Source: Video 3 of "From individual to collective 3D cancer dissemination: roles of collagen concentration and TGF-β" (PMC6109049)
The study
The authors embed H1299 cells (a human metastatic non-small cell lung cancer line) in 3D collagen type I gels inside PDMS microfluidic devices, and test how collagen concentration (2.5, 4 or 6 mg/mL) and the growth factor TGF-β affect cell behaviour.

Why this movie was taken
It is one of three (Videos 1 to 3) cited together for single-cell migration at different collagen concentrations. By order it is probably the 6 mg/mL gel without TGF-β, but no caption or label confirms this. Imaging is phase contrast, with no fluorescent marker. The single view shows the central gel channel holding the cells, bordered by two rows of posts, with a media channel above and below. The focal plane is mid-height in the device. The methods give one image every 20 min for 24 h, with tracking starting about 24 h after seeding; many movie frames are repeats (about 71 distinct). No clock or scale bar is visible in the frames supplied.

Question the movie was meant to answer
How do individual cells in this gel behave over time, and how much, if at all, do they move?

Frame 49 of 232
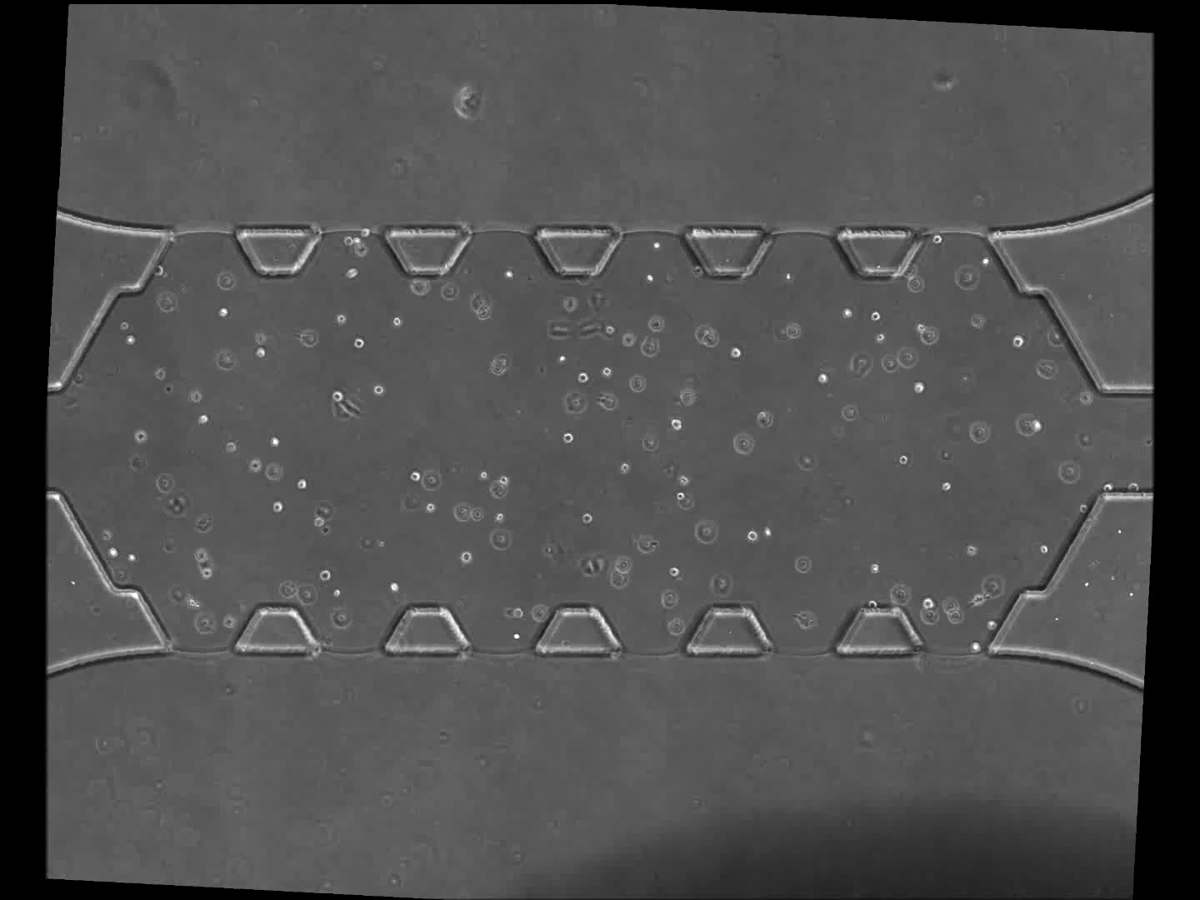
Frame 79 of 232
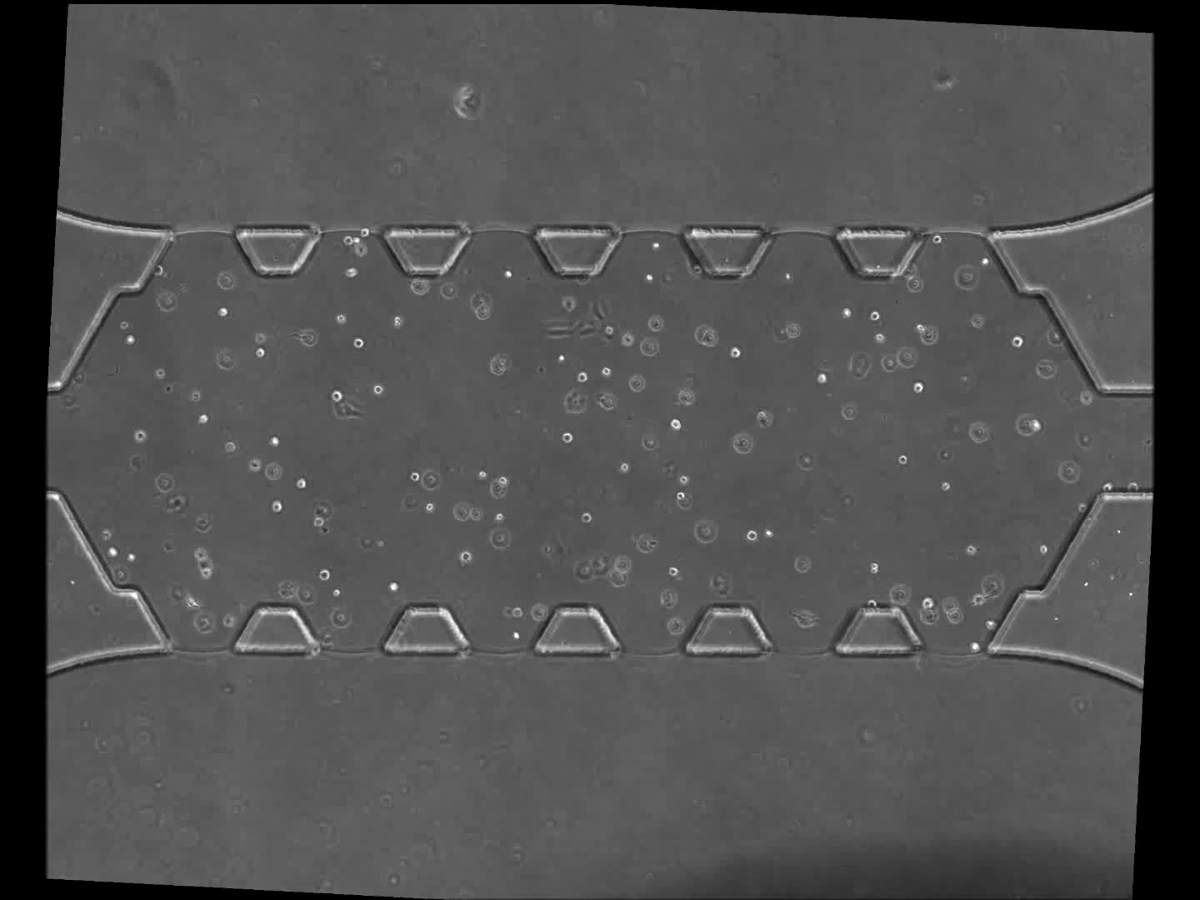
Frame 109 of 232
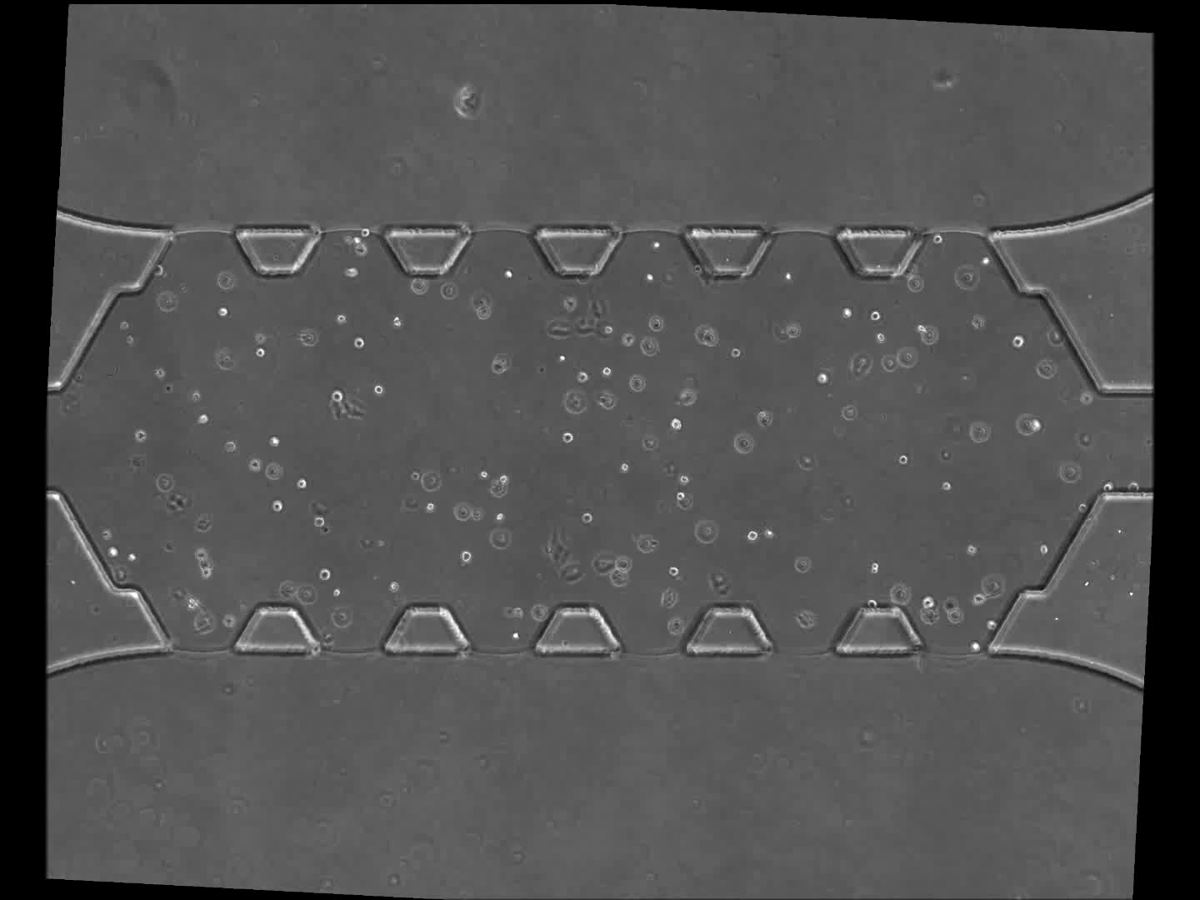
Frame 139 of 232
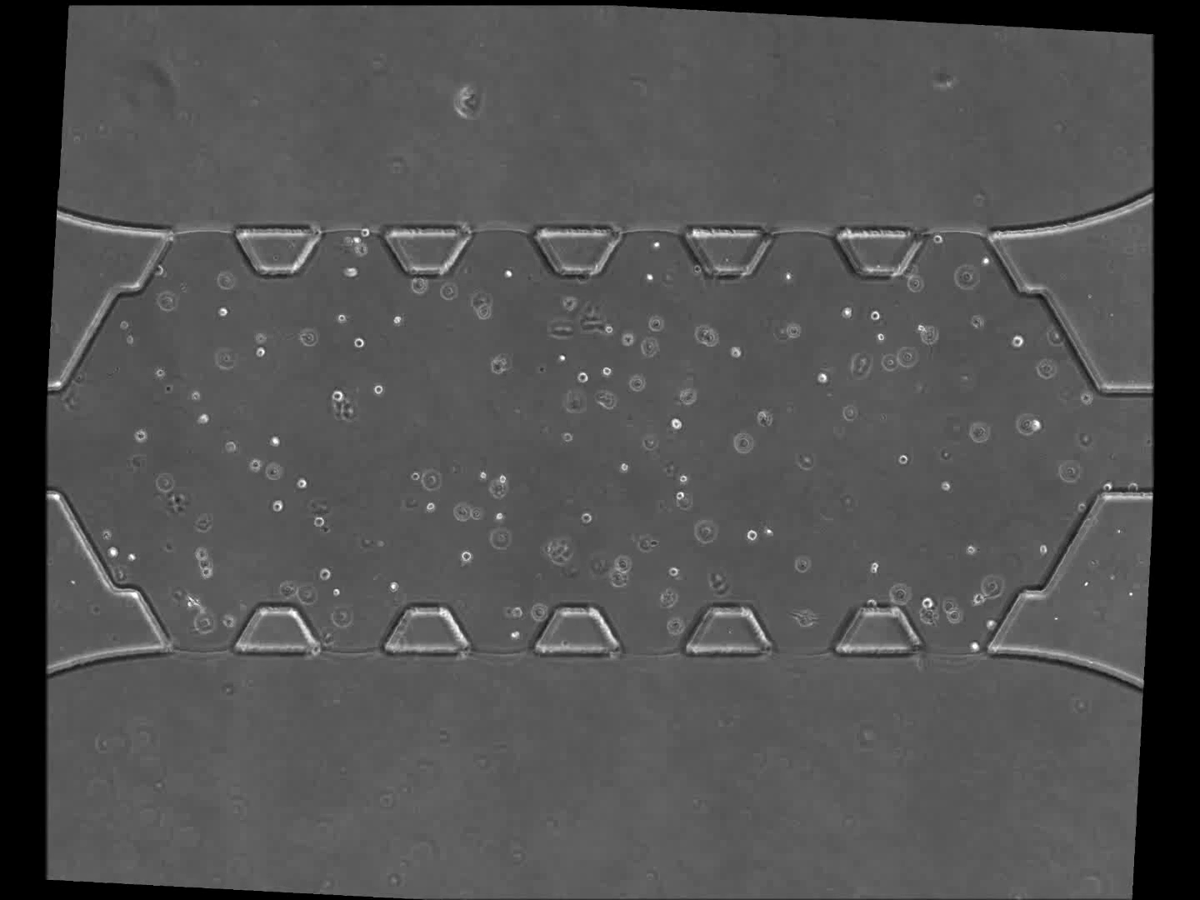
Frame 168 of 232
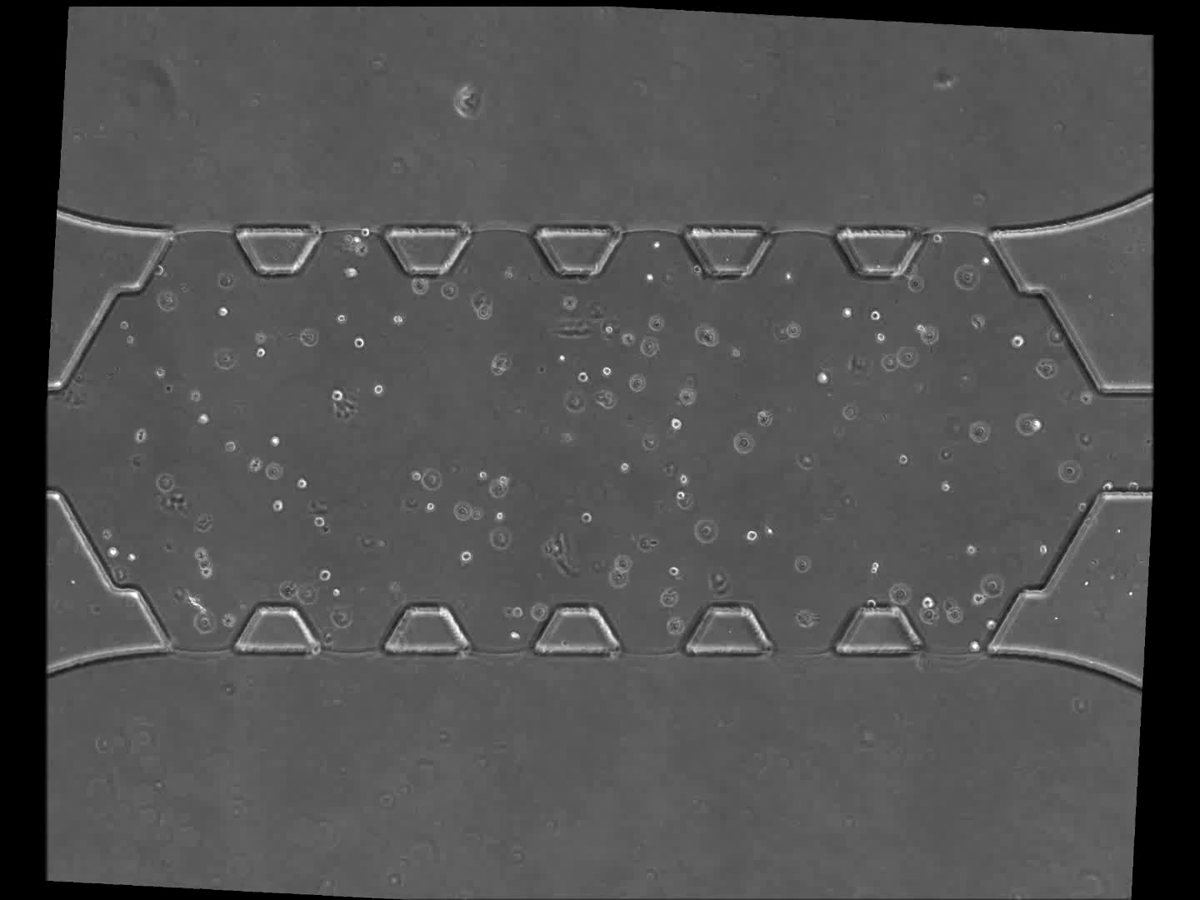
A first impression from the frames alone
A bright 'inactive' cell slowly becomes a stacked doublet, then a tapered chain pointing at the post. Seen in the close-ups: the cell is one compact bright body early on, gains a second body beneath it by about frames 46-79, keeps the stacked pair through frames 109-150, and looks longer, with a flared lower end, from about frame 176 to the end. The notes do not describe this cell. It belongs to the bright compact class otherwise treated as immobile or dying. Inference: it could be a slow or stalled division, a persistent large bleb, apoptotic fragmentation, or late polarisation. Emergence over hours in one fixed direction is slow for ordinary blebbing or cytokinesis and suggests growth along a local weak path in the gel.

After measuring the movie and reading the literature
A round cell becomes a touching pair
In a collagen gel, one small round lung cancer cell turns into two touching round bodies and stays that way, which may be an ordinary division or a pair that was already there and slowly turned into view.

What cannot be settled comes first: without a nuclear label or z-stack, this movie cannot tell a division from a pair that turned into view, and a test run on neighbouring objects weakened the division reading.

One small rounded cell (1 cell in 1 movie) sits in the gel above the rightmost lower post. For frames 1-43 it is one bright, nearly circular body. Over about three to five images it becomes two-lobed; by about frame 90 two similar phase rings are clear, and they persist to the end. Its long axis grows from 7.4 to 12.9 px with little change in width. Field drift is at most 1.4 px. Of 54 detected bright objects, at least two of them post edges, it is the only one that becomes a lasting doublet.

The first description needs correcting. The second body is not added beneath: the midpoint stays put and the profile extends upward at first. The axis turns by nearly 20°. The end state is a pair, with weak processes below it from about frame 140. Lying above a post says nothing in one cell about growth toward the post.

Division is the narrow favourite. Two equal bodies, a fixed midpoint, some gain in area and lasting persistence fit. Two cells in the other movies double sharply in one sampled step (Video 1 at frames 13-16, Video 2 at frames 147-151). Two further candidates picked by eye did not hold up cleanly: one lengthened slowly and partly reversed, the other showed no rise in aspect.

Three measurements go against division. The target's change is slower than those two sharp doublings. A test for an abrupt change was negative. And another small bright object in this movie alternates between one spot and two, as a tumbling pair would, so a compact bright spot here may hide two bodies. For division, the target never switches back, and its faint frame-1 skirt is no larger than in other bright objects. Fragmentation and blebbing are less likely because both bodies are smooth, alike and stable.

The paper uses Videos 1-3 for migration speed and does not mention this cell, but reports proliferation in all gels and clusters from single cells. Round division of cancer cells in collagen is already described (PMC4872764; PMC7887597). Nothing new is established; at most this is one unlabelled example of a known process.

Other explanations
1) A pre-existing pair tilted along z that turns into view, about 38%. For: (516,635) switches repeatedly between one spot and two, as a tumbling pair would (the tumbling itself is inferred); gradual onset and continued in-plane rotation of the target. Against: the target is steady as one body for about 10 images and then steady as a pair, never switching back; area and brightness rise. The whole-field sharpness index is steady but insensitive to one cell turning, so it does not count.
2) Apoptotic fragmentation, about 6%. Against: two smooth similar bodies, no scatter or fading. No death dye.
3) Large persistent bleb, about 4%. Against: equal lobes, each with its own ring.
4) Late polarisation or growth along a weak path to the post, about 2%. Against: fixed midpoint, rotating axis, both ends extend; one cell only.
5) Codec or drift artefact, <1%. Registered shifts at most 1.4 px and the change spans many keyframe groups.

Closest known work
PMC4872764 (opened, passages): HT1080 and MDA-MB-231 cells dividing singly in 3D collagen in a 'round' or 'elongated' mode, phase contrast every 2 min. Same: round division in collagen. Differs: other lines, far finer time steps, labels in part of the work. PMC7887597 (opened, passages): cancer cells, including rounded ones, push on collagen to divide. Differs: mainly MDA-MB-231, labelled spindle and histones. PMC6109049 (source; opened): H1299 clusters from single cells, no single event shown in text. PMC3382600: opening of abstract only. What is left as new: at most one unlabelled H1299 example, if it is a division.

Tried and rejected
First crop was aimed below the post at a different immobile bright cell. Two-Gaussian separations before frame 48 rejected as unresolved. Frame-difference test for an abrupt split: negative. Frame-1 skirt as evidence of a second body: not supported. Claim that (246,395) and (836,343) in Video 2 are clean repeats: withdrawn after measurement. Video 1 top-ranked object had a numerical failure and the re-crop missed it; not counted. Area match to 26% for one sphere becoming two equal spheres: too few pixels to weigh.

